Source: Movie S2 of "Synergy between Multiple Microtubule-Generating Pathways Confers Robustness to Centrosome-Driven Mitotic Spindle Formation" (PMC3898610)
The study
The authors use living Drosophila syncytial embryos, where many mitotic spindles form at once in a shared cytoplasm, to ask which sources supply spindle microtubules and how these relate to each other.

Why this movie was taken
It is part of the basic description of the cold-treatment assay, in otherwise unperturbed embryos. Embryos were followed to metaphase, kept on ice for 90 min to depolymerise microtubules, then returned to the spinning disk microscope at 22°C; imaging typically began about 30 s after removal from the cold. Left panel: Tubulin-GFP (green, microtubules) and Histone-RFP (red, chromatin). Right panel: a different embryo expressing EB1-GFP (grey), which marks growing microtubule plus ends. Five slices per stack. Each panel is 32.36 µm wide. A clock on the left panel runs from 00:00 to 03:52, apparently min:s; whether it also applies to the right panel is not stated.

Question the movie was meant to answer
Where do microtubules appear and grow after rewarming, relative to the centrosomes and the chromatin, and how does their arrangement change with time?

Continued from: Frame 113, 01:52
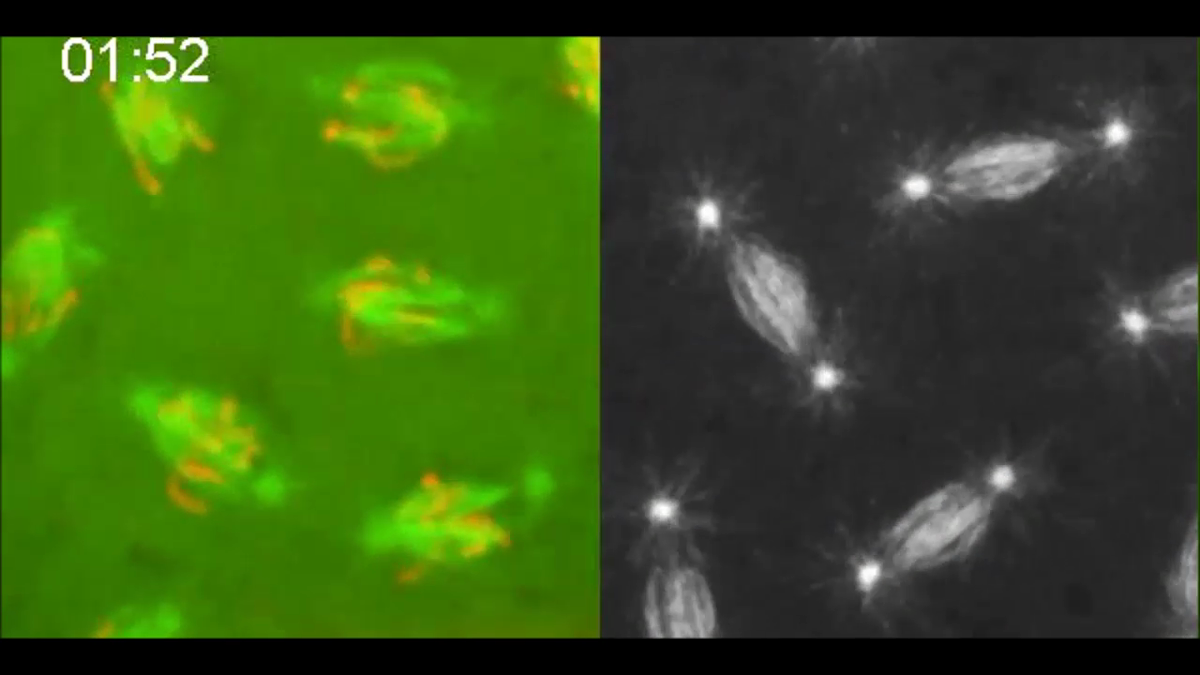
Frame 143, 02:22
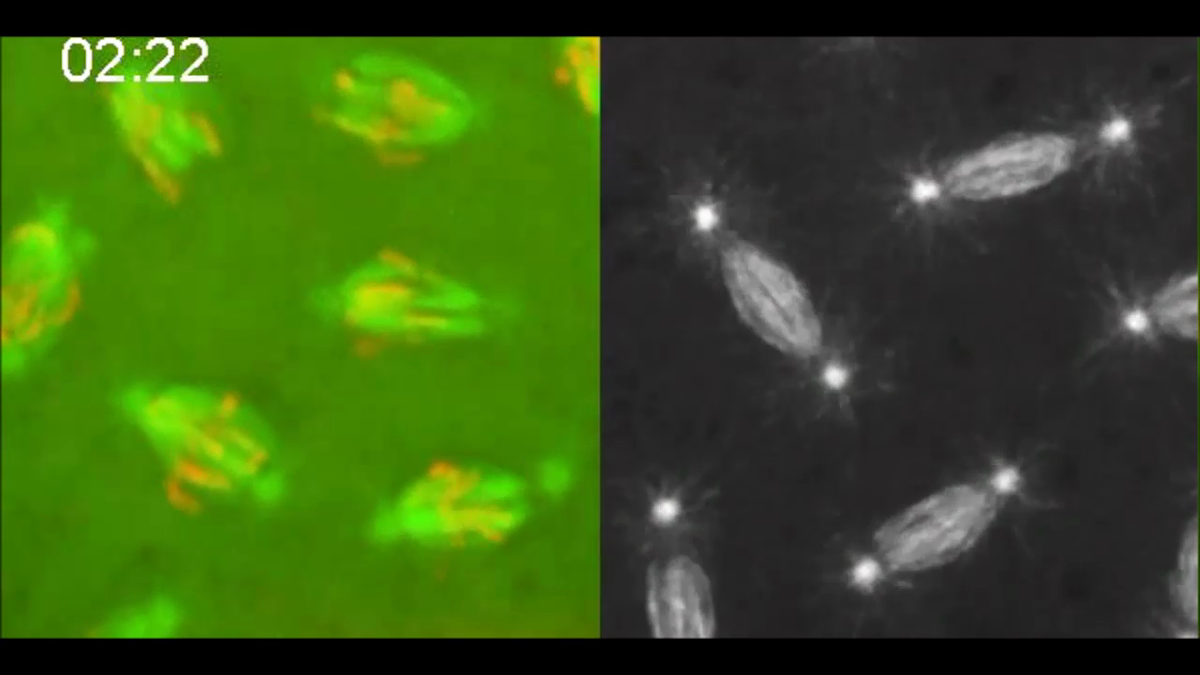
The spindles are consolidating, and their bodies are growing out toward the poles. In the EB1-GFP embryo, pole spacing remains about 9 to 11 µm while the sparse gaps shrink by about 0.3 to 0.6 µm at both ends of all three complete arrays. Even the weakly linked array shortens its gap, from about 3 to 2.5 µm. New growth and sliding probably extend the bodies, while minus-end motors may gather their ends toward the centrosomes.

In the Tubulin-GFP embryo, scattered fibres gather into thicker, parallel bundles, and the bodies take on the fuller lens shape the EB1-GFP embryo reached earlier. Around the upper cluster, bowed fibres close into a continuous outline, while the lower-left body fills in toward a centrosome that had stood nearly apart. The lower-right body also broadens, but its outer centrosome stays separated by a narrow, dim gap even as both shift the same way.

Kinetochore fibres are probably forming among these bundles, since chromosome arms increasingly lie along them. Outlying chromatin beside the central and lower-right spindles fades or shortens over the interval, consistent with chromosomes being drawn inward, though some may simply leave focus. No plate forms, so alignment has perhaps begun but is incomplete.

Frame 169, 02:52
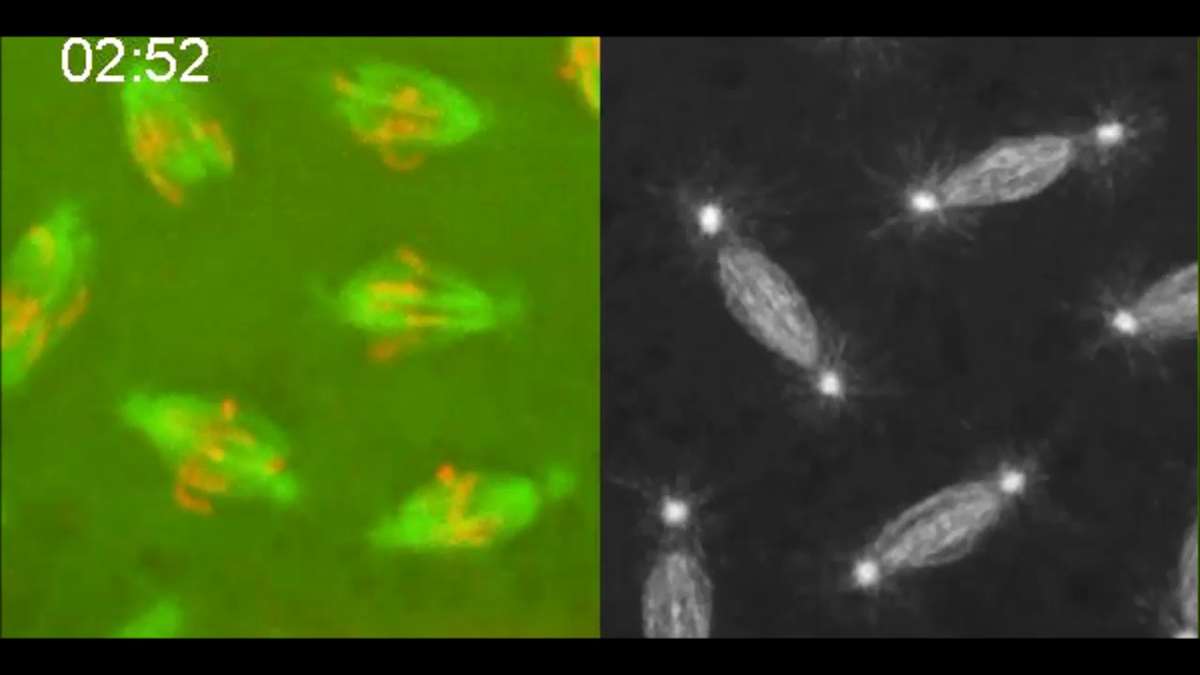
The chromosomes are congressing, moving from the poles toward the spindle middle. In the lower-right spindle, chromosome arms that lay lengthwise almost to one end gather by about 02:40 into a short, irregular band across the axis, leaving tubulin-rich half-spindles on either side. The upper-right chromatin shortens along its axis from about 5.4 to 3.5 µm as an arm withdraws from one end, and the central spindle shows a milder version. Probably kinetochores are gaining attachments to both poles, while microtubule dynamics and chromokinesin pushing on the arms centre them. No full plate exists, and the lower-left chromosomes remain scattered.

Pole focusing advances too: forked bundles in the central spindle converge toward one pole, and the lower-right body extends toward its detached centrosome, narrowing the gap. The outlying chromatin below the central spindle is still there, so its earlier fading was probably focus rather than inward movement.

In the EB1-GFP embryo, poles stay 9 to 11 µm apart, but bodies taper more sharply. The weakly linked array sends a thin bridge toward its distant centrosome, its gap falling to just under 2 µm, while body and poles tilt together by a few degrees.

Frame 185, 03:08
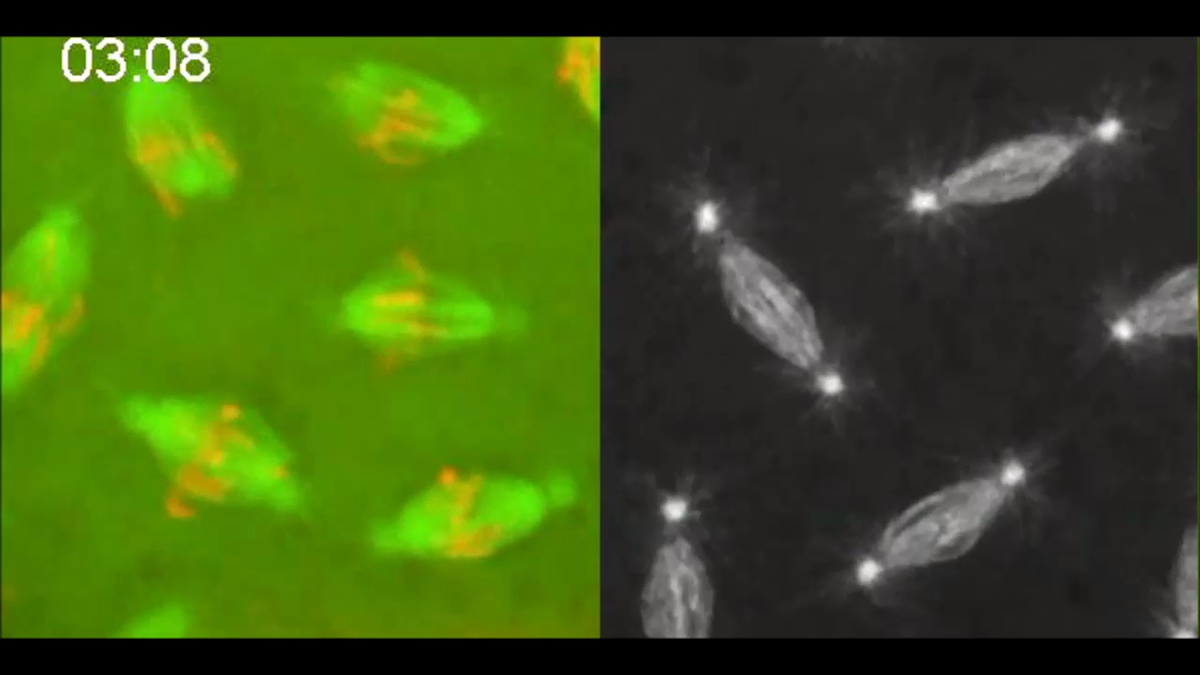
Congression is spreading to spindles that lagged. In the lower-left spindle, chromosomes I called scattered at 02:52 gather by about 03:02 into a loose, slanted band across the axis, and the isolated chromatin near one pole shrinks and fades from about 03:00. The upper-right spindle's chromatin finishes withdrawing from one end and compacts near the middle. Some arms may simply have left focus, but the gathering at mid-spindle supports real movement, probably as kinetochores gain attachments to both poles and chromokinesins push on arms. The lower-right band persists across its spindle, while the central one still holds chromosome arms lengthwise, so nuclei sharing one cytoplasm align at different rates.

In the EB1-GFP embryo, pole spacing remains about 9 to 11 µm as growth continues throughout the bodies. The weakly linked array keeps its thin bridge and tapered end, but its gap stays near 2 µm, while the lower-right Tubulin-GFP spindle still has an outer centrosome standing apart. Alignment can therefore advance before pole attachment is complete; no chromosome separation is visible.

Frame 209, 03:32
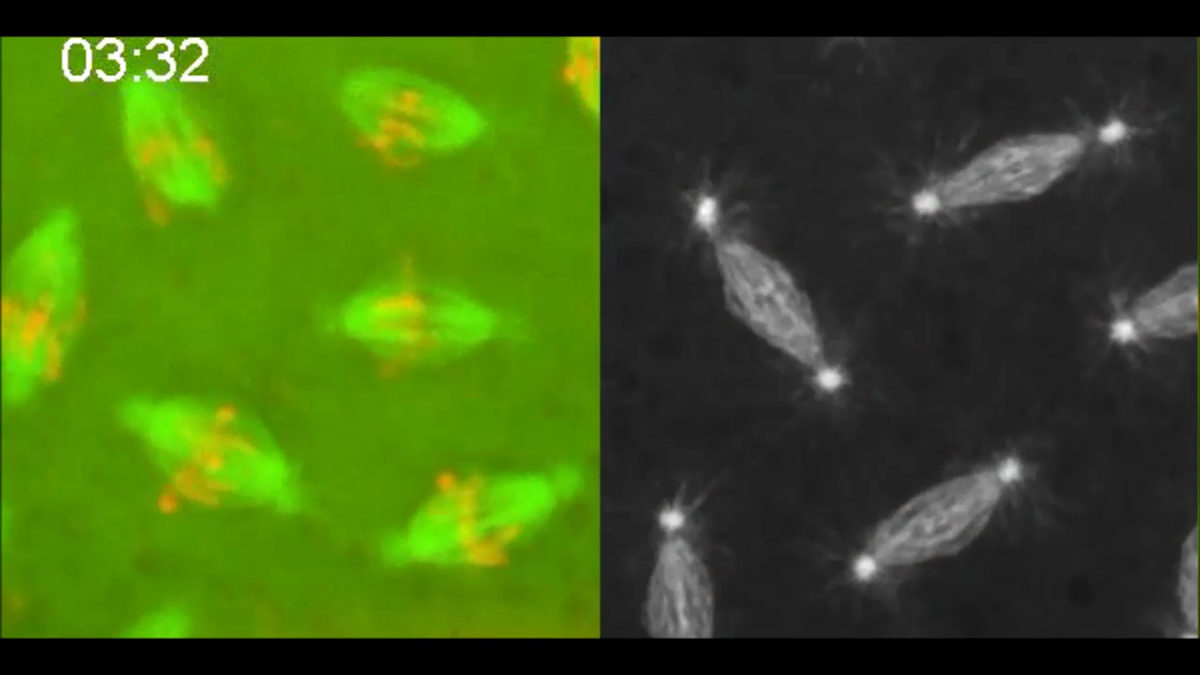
Congression now reaches the central spindle, the one that still held chromosome arms lengthwise. Its chromatin draws back from the spindle ends and shortens along the axis, leaving an irregular band across the middle with tubulin-rich half-spindles on either side. The upper spindle's chromosomes also gather into a more transverse cluster. Kinetochores are probably replacing one-sided attachments with links to both poles, although arms still project outside the spindles and no tight plate has formed.

Body and pole also join more closely. The lower-right Tubulin-GFP body slims and extends into the outer centrosome that had stood apart, so the gap I noted at 03:08 is now largely bridged. In the EB1-GFP embryo, a centrosome at the lower-left edge shifts about half a micrometre toward its array. Motors such as dynein may help gather microtubule minus ends toward these centrosomes, but elsewhere dim gaps persist. Growing ends still fill the bodies, pole spacing holds near 9 to 11 µm, and no chromosomes separate.

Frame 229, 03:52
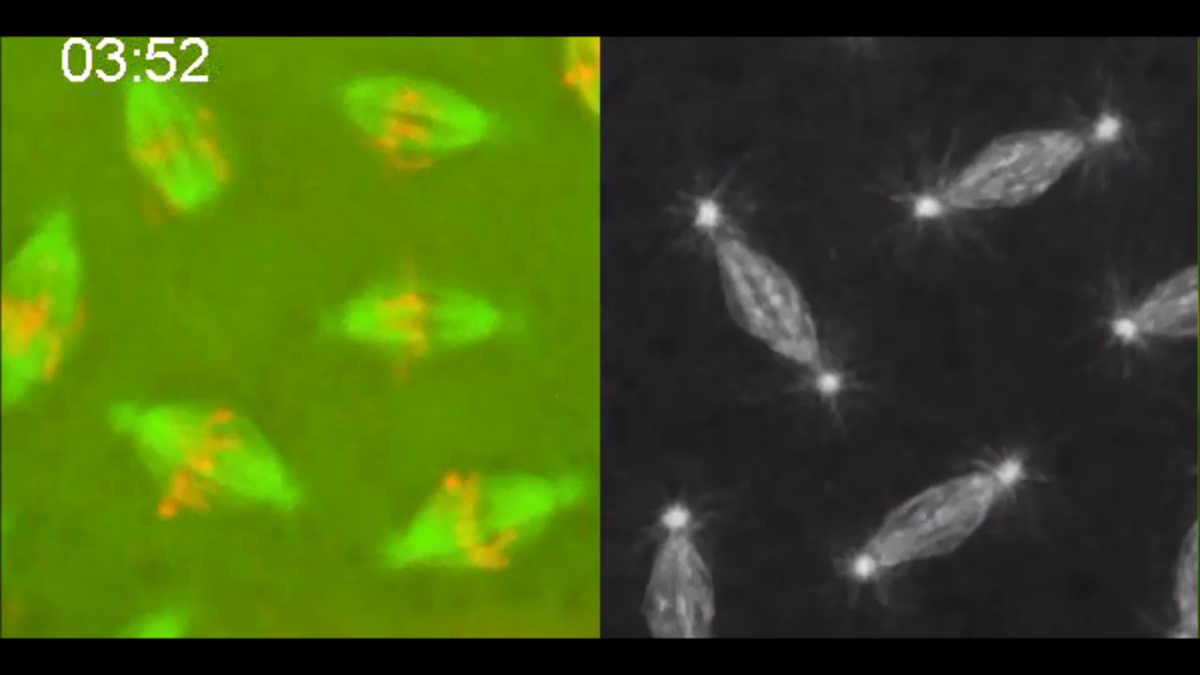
The chromosomes are tightening toward a metaphase arrangement, most clearly in the central spindle, where Histone-RFP narrows into a band across the axis while the tubulin-rich body slims slightly. In the lower-left spindle, chromosomes gather into a more compact, slanted band. Kinetochores are probably correcting remaining one-sided attachments, as chromokinesins and microtubule turnover centre the arms. Arms still project beyond the spindles, the upper-left spindle remains less ordered, and no chromosomes separate, as expected if the spindle checkpoint still delays anaphase.

In the EB1-GFP embryo, growing ends still fill the bodies and pole spacing holds near 9 to 11 µm. The uppermost array, long poorly linked to its distant pole, now ends little more than 1 µm from that centrosome, with denser growth bridging the space. Its neck at the nearer centrosome thins at about 03:40 and then widens again, so connections to the poles remain changeable. Asters keep sending out rays of about 3 µm. Spindle bodies have thus rebuilt within minutes from growth at centrosomes and between them, with alignment following later; a chromatin origin for the central growth remains likely but is not directly shown here.

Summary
In these syncytial embryos, cold removed the spindles but left condensed chromosomes between paired centrosomes. At 00:00, imaging already showed EB1-marked ends radiating from the centrosomes and one faint wedge between a pair. By 00:06, growing ends clustered between all three complete pairs, and by 00:18 to 00:32 they filled tapered arrays. Until 01:48 the arrays became smoother and more parallel while sparse gaps persisted before several poles; from 01:52 the bodies grew toward the poles and these gaps shrank. Two pairs of poles moved 1.1 to 1.5 µm apart by 01:48 and one about 0.6 µm by the end, giving final spacings of 9.4 to 11.2 µm, though tilt may contribute.

In the other embryo, Tubulin-GFP began gathering within chromosome clusters by 00:06 to 00:18 and formed lens-shaped spindles by 02:22. Chromosomes moved toward mid-spindle mainly after about 02:22, unevenly among nuclei, and formed irregular bands by 03:52, without separating. Centrosomal, chromatin-dependent (Ran-GTP) and Augmin-dependent nucleation probably cooperate; kinetochore attachment and chromokinesins probably drive alignment. The movie tests none of these molecules. Right-panel times assume a shared clock.

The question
The movie answers this partly. Microtubules grow from centrosomes (00:00) and in a separate zone midway between them (clear by 00:06). That zone becomes the main spindle body by 00:32 and an ordered, tapered array by 01:00, still about 3 µm short of one pole at 01:48 but little more than 1 µm short by 03:52. The change from asters to spindles is clear.

The relation to chromatin is less certain. Tubulin-GFP rises inside Histone-RFP clusters from the first seconds and is strong by 01:00, placing polymer there, but the EB1 embryo has no chromatin marker. Other work on cold-treated fly embryos reports that dominant-negative Ran or Augmin inhibition abolishes growth around chromatin (PMC4659922), and a companion embryo with Augmin blocked shows asters without compact central patches over the same first minute, though its chromosomes may be at an earlier stage. Imaging also began about 30 s after rewarming, so the first site of regrowth remains unresolved.

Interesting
First, spindle bodies keep their shape despite sparse links to centrosomes, and their coupling looks loose. One body turned with both poles by about 8 to 9° from 01:00 to 01:30, but when the poles swung back 4 to 5° by 01:48, the body hardly followed. Thin bridges may carry some force, or flow may move the parts. I am confident of the gaps in projection, less of the mechanics. Cutting a bridge by laser, with deeper stacks and dynein inhibition, would test this.

Second, outward astral growth shortened as central growth rose (00:06 to 00:18), but from 00:18 to 01:24 it brightened again around the centrosomes while the bodies kept brightening too. Lasting competition for dimer or nucleation factors is therefore unlikely to explain it; a brief competition or local stabilisation remains possible. My confidence is low to moderate. Tracking EB1 comets while blocking central nucleation, or ablating centrosomes, should show whether the other site gains.

Third, neighbouring nuclei aligned at different rates in one cytoplasm: the lower-right chromosomes formed a band by about 02:40, the lower-left by about 03:02 and the central ones by about 03:32. Local attachment history may set the pace. I am fairly confident of the asynchrony, though focus contributes. Volumetric imaging of kinetochores, tubulin and a checkpoint protein such as Mad2 would test it.

